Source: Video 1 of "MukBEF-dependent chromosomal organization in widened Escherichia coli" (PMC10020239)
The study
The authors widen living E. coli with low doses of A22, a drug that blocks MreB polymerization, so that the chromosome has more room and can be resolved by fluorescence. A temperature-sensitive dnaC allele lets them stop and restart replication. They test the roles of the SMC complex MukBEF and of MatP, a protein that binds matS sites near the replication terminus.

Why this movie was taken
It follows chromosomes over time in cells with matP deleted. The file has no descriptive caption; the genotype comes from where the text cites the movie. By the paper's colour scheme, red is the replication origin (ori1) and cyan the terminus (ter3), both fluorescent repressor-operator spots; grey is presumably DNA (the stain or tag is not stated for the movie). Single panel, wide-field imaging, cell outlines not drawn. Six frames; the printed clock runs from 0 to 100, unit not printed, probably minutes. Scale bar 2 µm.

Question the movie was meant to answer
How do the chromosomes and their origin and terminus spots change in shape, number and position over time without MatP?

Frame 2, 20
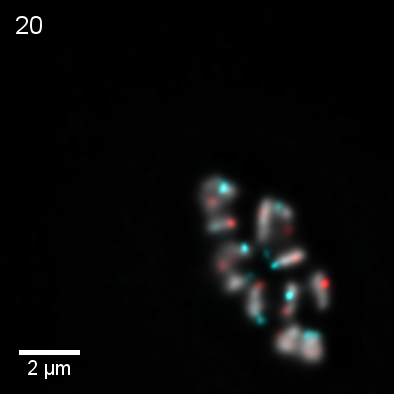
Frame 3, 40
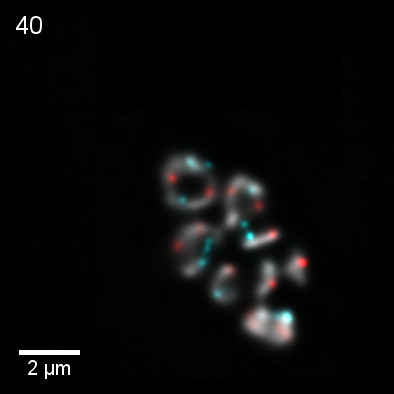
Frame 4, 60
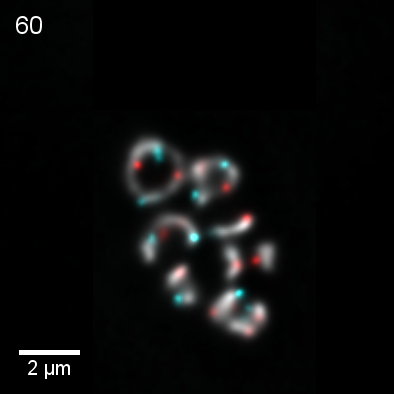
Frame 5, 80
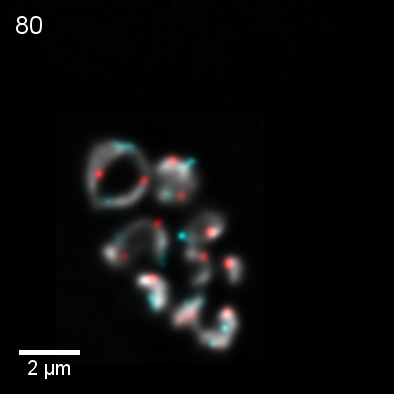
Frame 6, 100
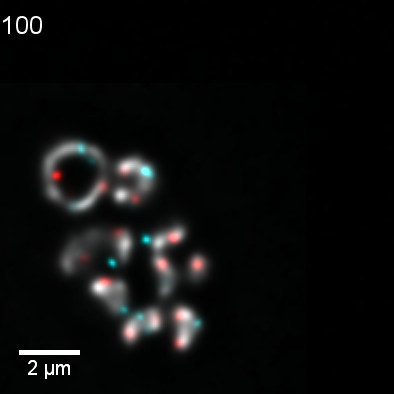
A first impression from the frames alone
Ori1 and ter3 stay nearly fixed while the DNA between them refolds. Seen: relative to the ring, this nucleoid's ter3 and ori1 shift only slightly between 40 and 100, roughly as the colony spreads, and from 60 on they stay about 0.9 to 1.1 µm apart. Over the same time the bulk DNA goes from rod to thin-tailed rod to hook to two lobes. ter3 is a bright round spot beyond the dense DNA at 80 and 100. A freely fluctuating polymer should carry its loci with it, so this looks like a chromosome held at two points. Inference: ter3 may be held at a cell pole or the envelope, which would be surprising without the MatP-ZapB link. A thin, unresolved DNA strand would have to connect it to the body.

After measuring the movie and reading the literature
DNA spots look pinned; one frame disagrees
In one bacterial nucleoid lacking MatP, the origin and terminus spots have nearly the same relative position in three of four frames while the DNA changes shape, but they differ in the fourth, and a neighbouring nucleoid has an equally steady pair, so the movie does not show that the spots are held.

Origin and terminus that stay put while the DNA between them refolds would suggest anchorage, surprising in cells without MatP, which links the terminus to the division machinery. The tests this needs, a membrane outline, dense sampling and a matP+ movie, are all missing. What can be tested is whether the two spots are unusually steady.

Seen: in one nucleoid the DNA goes from rod to tailed rod, spread hook and two lobes between 40 and 100. ter3 lies about 0.2 µm beyond the dense DNA at 80 and 100, as it did at 20.

The steadiness is divided evidence. Separation is 0.72, 1.26, 0.93 and 0.89 µm, so the reader's constant distance fails at 60. Over all four frames the rod's rms step, 0.47 µm, ties for the largest of nine locus pairs in four nucleoids. Against my reading, both large steps involve frame 60. Without it, the rod pair varies by only 0.10 µm and is second steadiest of nine; a pair in a neighbouring nucleoid gives 0.09, the other seven 0.16 to 0.43. Frame 60 is also the weakest: ter3 there is a faint focus at about a fifth of its usual signal, near a bright focus on the crescent's DNA. Choosing the bright one makes ter3 move more; no peak was found where a fixed ter3 should lie. So one frame of four contradicts fixity, and if it is discounted, two pairs of nine look fixed. Neither outcome singles out this nucleoid as held.

Across this colony ter detections fall in sparse DNA more often than ori detections, 16 of 47 against 5 of 59, in five of five frames, without a net colour shift. The same spots recur, and most ter detections are not in sparse DNA. Peripheral terminus loci are published for rod-shaped cells. Contrary to an outlying terminus here, the source draws ter3 inside a closed ring without MatP, shows it mostly on the ring, and an earlier paper found the thin terminal string lost in ΔmatP. What is left as new is edge ter3 in one widened ΔmatP colony, without a control.

Cause is untested. Widened chromosomes rearrange within minutes or less, so these frames cannot separate held spots from spots that return. Slow terminus foci are known to be only partly released by matP mutation. The source cites the movie for unseparated sisters and does not discuss locus mobility.

Judgement: most likely (about 70%) an ordinary nucleoid with ori and ter at opposite ends. Anchorage, about 10%, is neither shown nor excluded.

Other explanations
1. Loci held at a pole or the envelope without MatP: about 10%. For: near-identical vector at 40, 80, 100; ter3 on the same side in five frames and outside dense DNA in three. Against: frame 60; an equally steady neighbour; staying at one end of a small cell needs no tether. No membrane marker, n = 1.

2. ter3 identity error at 60, or outlying ter3 belongs to the crescent: about 10%. For: fivefold drop of the rod's focus at 60 beside a bright one, bright again at 80. Against: at 60 a faint focus stays on the rod tail and the bright one sits on crescent DNA; at 80 the crescent has its own ter at its tip; the faint track fits 60 to 80 with 0.10 µm residual against 0.62. If true, fixity fails more clearly.

3. Focus depth, cell rotation, clipping or deconvolution produce the apparent change at 60 and the hook at 80: about 10% as main cause, likely a contributor. For: stacks of 3 to 19 slices, deconvolved; display clipped at 255; ter signal low at 60. If only frame 60 is faulty, the pair could be steadier than I conclude. Against: no cyan peak was detected at 60 where the 40 and 80 vectors would place it.

4. Colour-channel misregistration puts ter outside DNA: under 5%; mean ter offset (-0.02, 0.02) µm, s.e.m. 0.03 and 0.02.

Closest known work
Nearest: PMC3040692 (opened): E. coli ter loci lie preferentially at the nucleoid periphery. Same: ter3 at the edge of or beyond dense DNA. Differs: rod-shaped cells, snapshots, MatP's role left open. What is left as new: only that edge ter3 is also seen in one widened ΔmatP colony.

PMC6522522 (opened): same widening and markers; thin terminal string in wild type but not in ΔmatP; sub-minute rearrangements. Partly contrary to the outlying ter3 here.

PMC7394560 (opened): ter is as mobile as an ori-proximal locus except for bright paired foci, whose low mobility is only partly suppressed by matP mutation. So slow ter without MatP would not be unprecedented. Differs: 0.5 s tracking, rod-shaped cells.

PMC10657355 (opened): ter goes from new pole to mid-cell within about 5 min, independent of the MatP-divisome link; ori and ter at opposite nucleoid ends.

PMC7305307 (opened): widened wild type, ter stays at the septum for long periods.

PMC4738335, PMC8379921, PMC7163298 (opened at keyword passages): background; nothing on pinning in those passages.

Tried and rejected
- My own first claim that the rod pair moves as much as any neighbour: narrowed, because it depends on frame 60. Without it, the rod is second steadiest of 9 pairs.
- Similarity fit of the colony to origins: too noisy to call any locus static. Within-nucleoid vectors remove drift but not cell rotation.
- Bright focus at 60 as the rod's ter3: less likely, and makes the loci move more.
- Colour-channel shift: rejected.
- A separate DNA strand to ter3: not resolved; at high gain ter3 touches the faint edge of the body at 80 and 100.
- Clock 0: unused, colony cut off at the frame edge.

